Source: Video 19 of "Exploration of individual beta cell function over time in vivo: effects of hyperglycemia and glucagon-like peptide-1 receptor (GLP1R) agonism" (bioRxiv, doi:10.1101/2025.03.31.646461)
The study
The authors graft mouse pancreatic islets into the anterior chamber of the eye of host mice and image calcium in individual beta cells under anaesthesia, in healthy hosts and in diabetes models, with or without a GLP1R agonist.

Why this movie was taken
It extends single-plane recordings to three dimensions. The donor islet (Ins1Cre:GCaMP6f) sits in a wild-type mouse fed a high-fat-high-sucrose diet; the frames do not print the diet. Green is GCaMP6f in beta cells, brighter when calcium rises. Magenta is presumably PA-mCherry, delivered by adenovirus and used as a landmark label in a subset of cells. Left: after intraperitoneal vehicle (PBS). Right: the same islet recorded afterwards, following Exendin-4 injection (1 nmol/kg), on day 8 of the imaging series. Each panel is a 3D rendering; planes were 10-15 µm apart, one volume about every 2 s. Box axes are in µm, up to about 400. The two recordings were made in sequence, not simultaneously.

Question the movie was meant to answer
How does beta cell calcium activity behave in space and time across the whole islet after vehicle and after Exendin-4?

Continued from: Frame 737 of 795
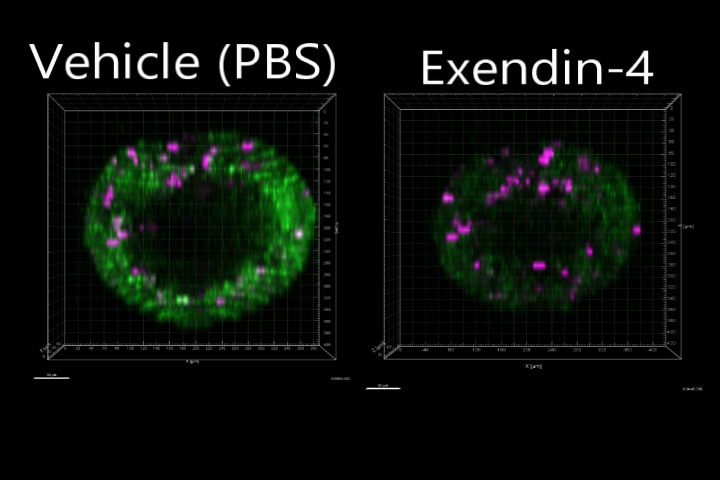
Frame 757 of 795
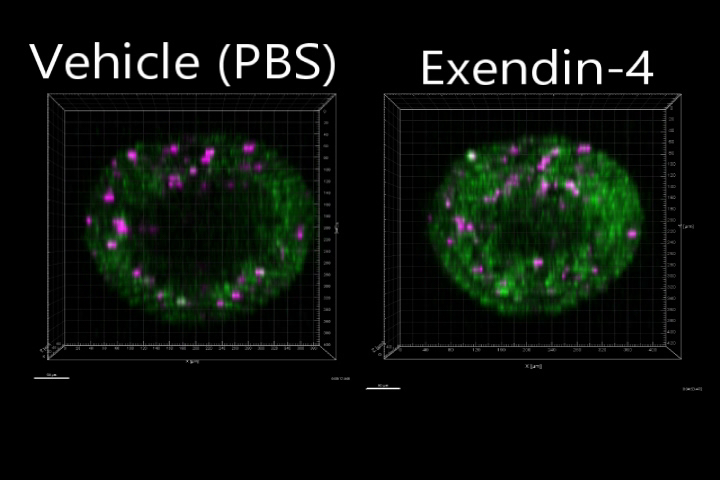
After Exendin-4, the beta cells leave their islet-wide quiet in another broad pulse that starts on the first flank and reaches the second flank late. Calcium lifts faintly on the upper first flank, extends down that flank and across the upper rim while part of the lower edge stays dim, then climbs on the second flank until nearly the whole rim is active. Gap-junction spread from the first flank probably explains this order, but the start looks higher than before, so I would revise the lower first flank from a fixed start site to one of several excitable sites on that side. Landmarks shift between volumes, so the exact origin is uncertain; the sustained rise is not.

Under vehicle, the shared pulse ends on both sides within a similar time. Second-flank calcium eases first, while the lower edge and upper inner rim stay bright, then most of the rim falls, leaving weak residual activity. Landmark cells stay bright in place, so this is probably true repolarisation. The second flank therefore does not always outlast the first.

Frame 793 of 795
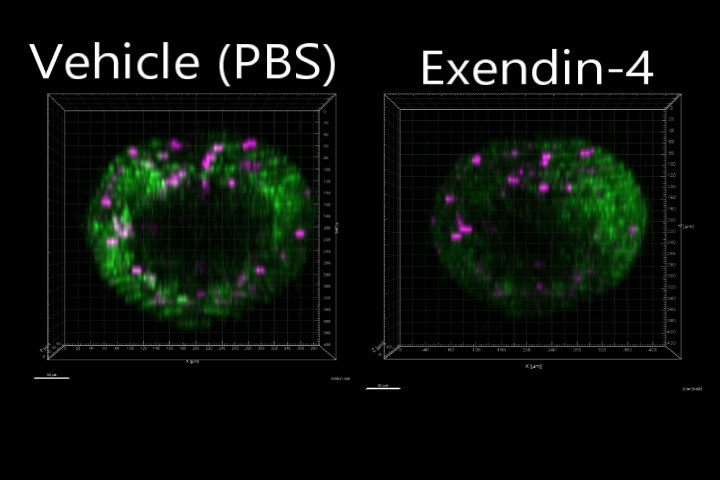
Under vehicle, the islet repeats the recruitment order of its last broad pulse, starting again on the first flank. Its residual calcium fades to islet-wide quiet, then beta cells rise on the lower first flank, with a few along the lower edge. Activity climbs that flank into the upper inner rim, and the second flank joins last, about 10 s after the start, while the first stays high. This second sequence from quiet strengthens the case for an excitable start site there in the planes now sampled, probably spreading depolarisation through gap junctions, and again shows that neither the order nor the reach requires Exendin-4. Landmark cells nearly hold their pattern, so the recruitment is probably real.

After Exendin-4, the broad pulse appears to end one-sidedly again: within a few seconds the first flank, lower edge and much of the upper rim dim, leaving the second flank active. Many landmark cells are lost as this happens, so a change in sampled depth may account for part of the drop. That panel then stops changing altogether, its clock held at about 5 min, so its recording has ended; the held signal is not evidence of sustained calcium, and this last plateau's duration is unknown.

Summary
This grafted islet's beta cells form regional groups that fire calcium pulses, probably coupled through gap junctions; coupling, cAMP and insulin were not measured. The clocks show 2.63 s per volume under vehicle (8 min 41 s in all) but 1.55 s after Exendin-4 (5 min), so equal frame numbers are not equal times.

Under vehicle, the second flank pulses about every 29 s (24-34 s), faintly at frame 75, clearly from 123, growing until about 311. The first flank followed by 5-8 s to about 399, then by about 18 s (403-519), then fell silent. An inner lower-edge group led second-flank pulses at 617 and 665. At 672 the tissue shifted to different planes for good; in those, broad pulses from the first flank recruited most of the rim by 737 and 793.

After Exendin-4, pulses came every 16-20 s from the start, the first flank or lower edge usually leading. The second flank stayed active about 27 s around 255; a near-islet-wide pulse (351) gave way to quiet and weak activity through 533. Long pulses starting on the first flank followed (569, 633, 757). That panel froze near 773.

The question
The movie answers this partly. Calcium is regional and variable: pulses can stay on one flank (521, 571 under vehicle; 597 after Exendin-4), pass between regions (309) or engage most of the rim (737 and 793 under vehicle; 633 and 697 after Exendin-4, though sampling exaggerates 697). In the companion chow-fed vehicle recording (video 18), different parts of the islet rise and fall together, so this islet looks less coordinated. Exendin-4 was accompanied by immediate activity, shorter early intervals and later second-flank pulses of about 18-27 s, against 15 s or less under vehicle. In pancreas slices Exendin-4 given with glucose raised oscillation frequency by 20-32% [PMC10826511]. However, Exendin-4 also had a long quiet spell, and vehicle eventually matched its reach and starting side. A consistent drug effect is therefore not established: this is one islet recorded sequentially, with motion, a poorly visible core and no displayed glucose.

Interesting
1. Under vehicle, one flank keeps a steady beat while the other drifts from 5-8 s to 18 s behind it. A fixed conduction delay would not do this, so weakly coupled regional oscillators are likely. Confident of the drift, unsure of cause. Test with connexin-36 manipulation and regional metabolic sensors.

2. The leading side varies. After Exendin-4 the first flank leads by about 5 s in both early and late pulses, but the second flank starts the weak pulse near 500. Under vehicle the change from lower edge (617-665) to first flank (737, 793) spans the plane shift at 672, so it may only show different cells. Isolated islets do rotate their wave axis between oscillations [PMC11820133]. Test with faster, deeper, motion-corrected volumes.

3. After Exendin-4, the second flank repeatedly outlasts the first (597, 665, 721; 793 is confounded by a shift). Its cells may repolarise later, through local metabolism, excitability or blood supply. Vehicle pulses also grew from near silence without drug, so changing glucose or anaesthesia could matter. Test with a glucose clamp, perfusion imaging and order-swapped injections.

